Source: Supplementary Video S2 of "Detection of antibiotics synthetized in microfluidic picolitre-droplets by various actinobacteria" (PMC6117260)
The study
The authors grow actinobacteria from spores inside roughly 200 pL aqueous droplets in fluorinated oil, and test for antibiotic production by adding reporter bacteria to the droplets after incubation.

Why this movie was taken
It documents the picoinjection step on a microfluidic chip. Pre-incubated droplets containing grown micro-cultures travel in oil past a structure supplying an aqueous suspension of E. coli reporter cells. An alternating electric field from electrodes integrated into the chip is used with the aim of merging this suspension with passing droplets. The reporter carries a red fluorescent protein, but this movie is greyscale transmitted-light imaging with no fluorescence colour. The strain in the droplets is not stated; it is presumably a mycelium-forming Streptomyces or relative. Single panel, 201 frames; the printed clock runs from 0 to 250 ms, about 1.25 ms per frame. No scale bar; the paper's glass-chip channels are 50 µm deep.

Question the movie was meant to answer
What happens to the droplets and the reporter suspension at the injection site, and is it the same for every droplet?

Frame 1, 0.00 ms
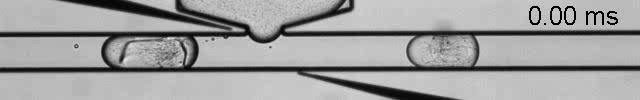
This system is a two-step antibiotic test carried out inside droplets. Each aqueous droplet is a closed culture vessel in which an actinobacterium has grown from spores. Actinobacteria of this kind typically extend branching hyphae and may release antibiotics, which the droplet would retain around the culture. E. coli reporters are added only afterwards, so they meet whatever has already accumulated; their later growth and fluorescence, not this movie, would reveal inhibition. Surfactant normally keeps aqueous surfaces apart in the oil. The alternating field should destabilise the thin oil film between them, letting pressurised suspension enter a passing droplet.

At this moment the reporters are still separate from both droplets. Their finely speckled suspension, probably individual cells, bulges from the nozzle as an intact rounded meniscus between the tapered electrodes. Both droplets carry granular, partly thread-like material, denser in some regions, consistent with mycelium, though single hyphae are not resolved. The droplets differ: the longer one holds sharp dark lines near its ends, perhaps an inner interface or contact with the glass rather than cells. One frame gives neither flow direction nor which droplet, if either, has already received reporters, so the length difference cannot yet be read as injection.

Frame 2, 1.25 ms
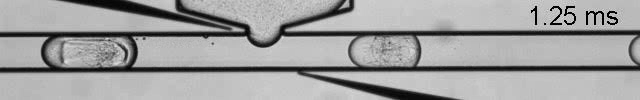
The oil is carrying both droplets past the nozzle, so the longer droplet is downstream of the injection site and the shorter one is still approaching. Both keep their lengths while travelling together, and another droplet enters behind them. The downstream culture has therefore probably just received reporters: it is about a third longer than its neighbour, and tiny specks trailing it could be satellites left when the liquid bridge broke. The merger itself was not seen, and unequal starting volumes remain possible.

Its inner dark outline has rounded from an angular shape within 1.25 ms, too fast for growth. This suggests a relaxing fluid boundary or a contact line on the glass; it does not show that reporters and mycelium have mixed.

At the nozzle, the E. coli suspension bulges slightly farther into the channel with its meniscus intact, consistent with pressure refilling it before the next culture arrives.

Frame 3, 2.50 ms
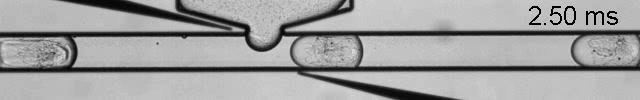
The next micro-culture has reached the edge of the injection site but has not yet received reporters. It keeps its length as it closes on the nozzle, and oil still separates its leading end from the E. coli meniscus. This gives a pre-injection size for this droplet, so any later lengthening can be judged against its own starting volume rather than its neighbour's.

The reporter suspension keeps bulging and now reaches about halfway across the channel, so the droplet will have to squeeze past it. That should thin the oil film, and the field probably needs such close contact to rupture it.

The specks behind the departing droplet are carried downstream, the one near the wall more slowly. They are therefore suspended in the oil, which fits satellites but does not prove that a bridge broke. The culture entering upstream holds curved, thread-like material with dark granules, suggesting that mycelial growth varies between droplets.

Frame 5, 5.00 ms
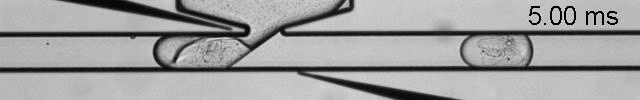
The E. coli suspension is being drawn out of the nozzle by the passing micro-culture, so reporter and actinobacterium now travel as one body, though not yet mixed. As the culture slides under the nozzle, a lobe of suspension swells ahead of it; by 5.00 ms this lobe rides at its front, linked to the nozzle by a thin layer and a wedge along the near wall. Surface tension and drag of the oil flow probably pull the trailing edge into its straight oblique line, and the supply has not pinched off.

The granular, thread-like mycelium stays behind a sharp dark boundary. That boundary could be an oil film the field has not ruptured, or fluids that have joined but differ optically, so physical contact is shown but coalescence is not.

This makes an inner interface between reporter and culture the likelier reading of the similar lines in the earlier, longer droplet, rather than glass contact. The next culture approaches at unchanged length, still without reporters.

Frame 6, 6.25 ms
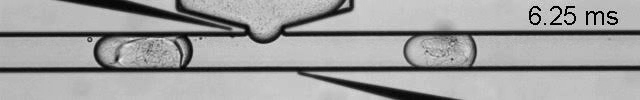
The culture has broken away from the nozzle carrying a dose of E. coli suspension. Within 1.25 ms the bridge pinched off, and the supply recoiled to a small rounded meniscus. The droplet is now about a third longer than before it arrived, while the next culture keeps its original length, so the gain came from the nozzle. Tiny specks trail behind it, as they did behind the earlier long droplet. This strengthens the readings that the specks are satellites from a broken bridge and that the earlier droplet had also been dosed.

Reporters and actinobacterium share one outer surface but are not yet mixed. The mottled front lobe, presumably reporter suspension, is separated from the granular mycelium by a sharp, bent boundary, and a second dark crescent lies at the rear. The suspension therefore probably wraps around the culture. A surviving oil film or incomplete coalescence could maintain that boundary; if a film persists, it would keep the E. coli apart from water-soluble antibiotics until it ruptures.

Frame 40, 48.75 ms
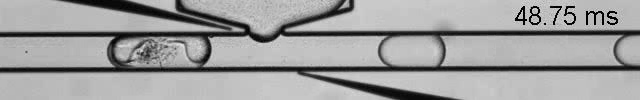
Injection remains repeatable, but the biology inside the droplets is not. Seven droplets have met the nozzle since 6.25 ms and all took E. coli suspension. One, with no visible mycelium, received it from 21.25 ms and broke free by 23.75 ms about 30% longer, so delivery does not require a culture. Such droplets probably received no viable spore, though ungerminated spores could go unseen; dosed with reporters, they could serve as no-antibiotic comparisons. Another clear droplet comes next.

The current culture has gained about a third in length. Its mycelium is a dense core with fringing, branched threads, probably hyphae, and it passed the nozzle as one clump. Suspension entered inside its thin front outline and now forms lobes at both ends, joined along the near wall. The clear droplet and an earlier dense culture were penetrated in the same way, whereas loosely filled cultures carried suspension as their leading end, as at 5.00 ms. Droplet contents may therefore steer the entry.

In the preceding dosed droplet, the inner boundaries softened into streaks within about 2.5 ms. That favours merged fluids of different refractive index beginning to mix, and weakens the surviving-oil-film explanation, although reporter contact with hyphae is not resolved.

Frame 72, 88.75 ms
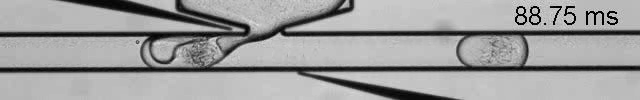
Dosing has missed no droplet since 48.75 ms: two clear droplets, three loosely filled cultures and one dense culture took suspension in turn, and another dense culture is doing so now. Each clear droplet broke free within 2.5 ms of contact, about a quarter longer, so E. coli delivery again did not depend on mycelium.

The current culture kept its length until it touched the refilled meniscus. Within 1.25 ms, suspension had entered inside its front outline as a smooth lobe, and more now follows through a wedge at its rear. The preceding dense culture was entered in the same way and left about 36% longer than it arrived. The three loose cultures instead carried suspension as their leading end, so entry differs with what the droplet holds.

The current mycelium is a dense granular mass gathered toward the rear, perhaps by recirculation inside the moving droplet; the next is a looser, thread-like network filling more of its droplet. In dense cultures, reporters therefore first enter largely mycelium-free medium, where any soluble antibiotic could reach them without contact with hyphae.

The refilling meniscus held a dark inner line after both clear droplets but not after the loose cultures. Probably some clear-droplet medium stays at the nozzle.

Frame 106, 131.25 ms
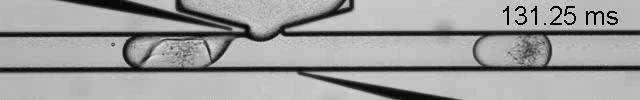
Dosing has worked on all six droplets since 88.75 ms and is nearly complete on this one, but the E. coli suspension does not enter every droplet the same way. This loosely filled culture's front was dented by the meniscus; 1.25 ms later suspension formed the leading end, with the mycelium behind a sharp boundary. The two dense cultures before it, and two clear droplets, instead had the lobe inside their own thin front outlines. The pattern follows what the droplet contains. Perhaps a spread hyphal network resists penetration, or its medium has a different surface tension; the movie measures neither.

The bridge has thinned to a tail and the supply is recoiling. The speck ahead of the culture does not contradict the broken-bridge reading: specks left on the wall by earlier breakups lag behind the flow, are caught up by the next droplet's front and pushed off into the oil ahead of it.

The preceding dense culture left about two-fifths longer than it arrived and became streaked within 2.5 ms, its mycelium still clumped. Reporters and secreted compounds may therefore begin mixing without dispersing the hyphae.

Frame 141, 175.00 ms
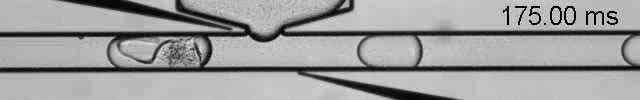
Reporter dosing remains steady: all six droplets since 131.25 ms were injected, one of them clear, and two neighbouring cultures show that both entry patterns lead to the same state. The preceding, loosely filled culture left the nozzle with suspension as its leading end; its sharp inner boundary rounded and then broke into streaks within 2.5 ms. Merged fluids beginning to mix is therefore likelier than a surviving oil film for this pattern too.

The current dense culture took the suspension inside its thin front outline, first as a finger and then as a wedge behind the mycelium. It lengthened by about a third and broke free, while the supply recoiled. Its granular mycelium was already gathered toward the rear and stayed clumped, so reporters again first met largely hypha-free medium.

The next droplet has no visible mycelium and is about a sixth shorter than this culture was before dosing. The clear droplet dosed near 150 ms, also shorter than the dense cultures ahead of it, gained about a third. If that proportion holds, a clear droplet could serve as a no-antibiotic comparison with a similar reporter-to-medium ratio.

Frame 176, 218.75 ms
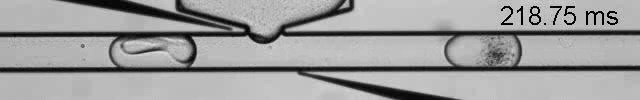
E. coli delivery goes on whether or not a culture is present. Since 175.00 ms, five clear droplets in a row and then two dense cultures have been dosed, and another clear droplet has just broken free. It kept its length until contact; within 1.25 ms suspension had entered inside its front outline, then ran along the near wall as a finger while a rear wedge followed. It is now about a third longer, and the supply has recoiled.

Its sharp inner boundary cannot be mycelium. It more likely marks suspension meeting medium of different refractive index, and it already fades mid-droplet, consistent with mixing. Hyphae may slow mixing, but this movie does not measure that.

The clear droplets, shorter to begin with, gained 24–35% in length; the two longer dense cultures gained about 40%. The dose therefore rises with droplet size, probably because a longer droplet spends more time at the nozzle; elsewhere, longer injection gave larger volumes (PMC11221878). Clear droplets could be no-antibiotic comparisons, although ungerminated spores might go unseen. Each left a dark line inside the refilling meniscus, probably retained medium, so they may not be independent of their neighbours. A dense culture with its mycelium at the rear comes next.

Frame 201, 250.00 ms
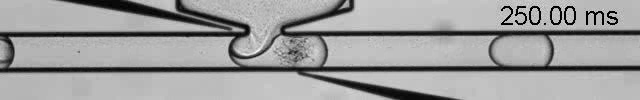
E. coli dosing stays regular to the end of the movie: droplets now arrive about every 5–6 ms, whether or not hyphae are visible, and none has been missed. A clear droplet took suspension inside its front outline and broke free within 2.5 ms, about a third longer than the clear droplet now approaching. The present culture is following the same path, with the bridge still open.

Its mycelium is a branched network around a dark core near mid-droplet, reaching toward both walls, so strong rear clustering is not general. The network stays together as the lobe enters ahead of it.

After the clear droplets of this interval detached, the refilling meniscus held a dark inner line with smoother fluid beyond it; after the dense cultures the line was fainter. Meniscus curvature alone should not depend on which droplet has just left, so a little droplet medium probably stays at the nozzle. At this contact, that fluid lies at the tip of the entering lobe, so traces of secreted antibiotic could carry into the next droplet. In another picoinjection system, such transfer was found to be rare (PMC3637249). Every dosing succeeded, but entry pattern, droplet size and culture vary; killing of reporters remains untested here.

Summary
Each droplet is a private culture vessel: an actinobacterium grows in it from spores and may release antibiotics, and E. coli reporters are added later to sense them. In this movie the reporters wait behind a pressurised meniscus that swells until a droplet arrives. The field probably ruptures the oil film on contact. At 5.00 ms suspension is being drawn into a passing culture; by 6.25 ms the bridge has broken, the culture is over a third longer and the supply has recoiled. All 43 droplets that reach the nozzle repeat this, the last still in progress at 250.00 ms. They arrive every 5.9 ms on average (range about 4.5–7 ms), roughly 170 per second. Fifteen show no visible mycelium; the first of these is dosed from 21.25 ms. Sharp inner boundaries became streaks within about 2.5 ms, probably joined fluids starting to mix, while mycelium stayed clumped.

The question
Every droplet took up E. coli suspension, and all 42 that finished left longer, with or without visible mycelium. The details are not the same. Suspension enters inside the front outline of clear droplets and of dense cultures (48.75, 88.75, 175.00, 218.75 and 250.00 ms), but forms the leading end of loosely filled cultures (5.00 and 131.25 ms). Length gain ranged from 24 to 43%: on average about 31% in clear droplets, which start shorter, and 37% in cultures. Absolute gain rises with starting length, probably because longer droplets spend more time at the nozzle; elsewhere injected volume grows with injection duration (PMC11221878). Individual reporters, exact volumes and complete mixing are not resolved, and no field-off comparison shows what the field contributes. The movie cannot show antibiotic action, because reporter growth and fluorescence develop far more slowly than 250 ms.

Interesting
Droplets fall into three kinds: clear, loose network and dense clump, 14 or 15 of each. Random spore loading could explain clear droplets, but they are about a tenth shorter than cultures and their order is uneven: five pass in a row from 177.50 ms, and no loose culture appears in the last 14. Several pooled droplet populations, strains or germination times could contribute. I am confident of the kinds, not the cause. Counting spores at encapsulation and following single droplets would separate these, and show whether biomass predicts reporter inhibition.

Entry pattern follows the culture type, and hyphae stay together through injection. In dense cultures reporters usually enter hypha-free medium first, so soluble antibiotics could act without cell contact. Spread hyphae may resist the lobe, or secreted compounds may change surface tension; both are guesses. Labelled hyphae, fluorescent E. coli, a soluble dye and surface-tension measurements on loose and dense cultures would test it.

The refilling meniscus held an inner line after all 15 clear droplets, faintly after most dense cultures and not after loose ones. Curvature alone does not explain that, so I now think some droplet medium stays at the nozzle and enters the next droplet. This could blur producers with non-producers, although carry-over was rare in another picoinjection system (PMC3637249). Alternating dyed and undyed droplets, then antibiotic-loaded and blank ones, would measure it.

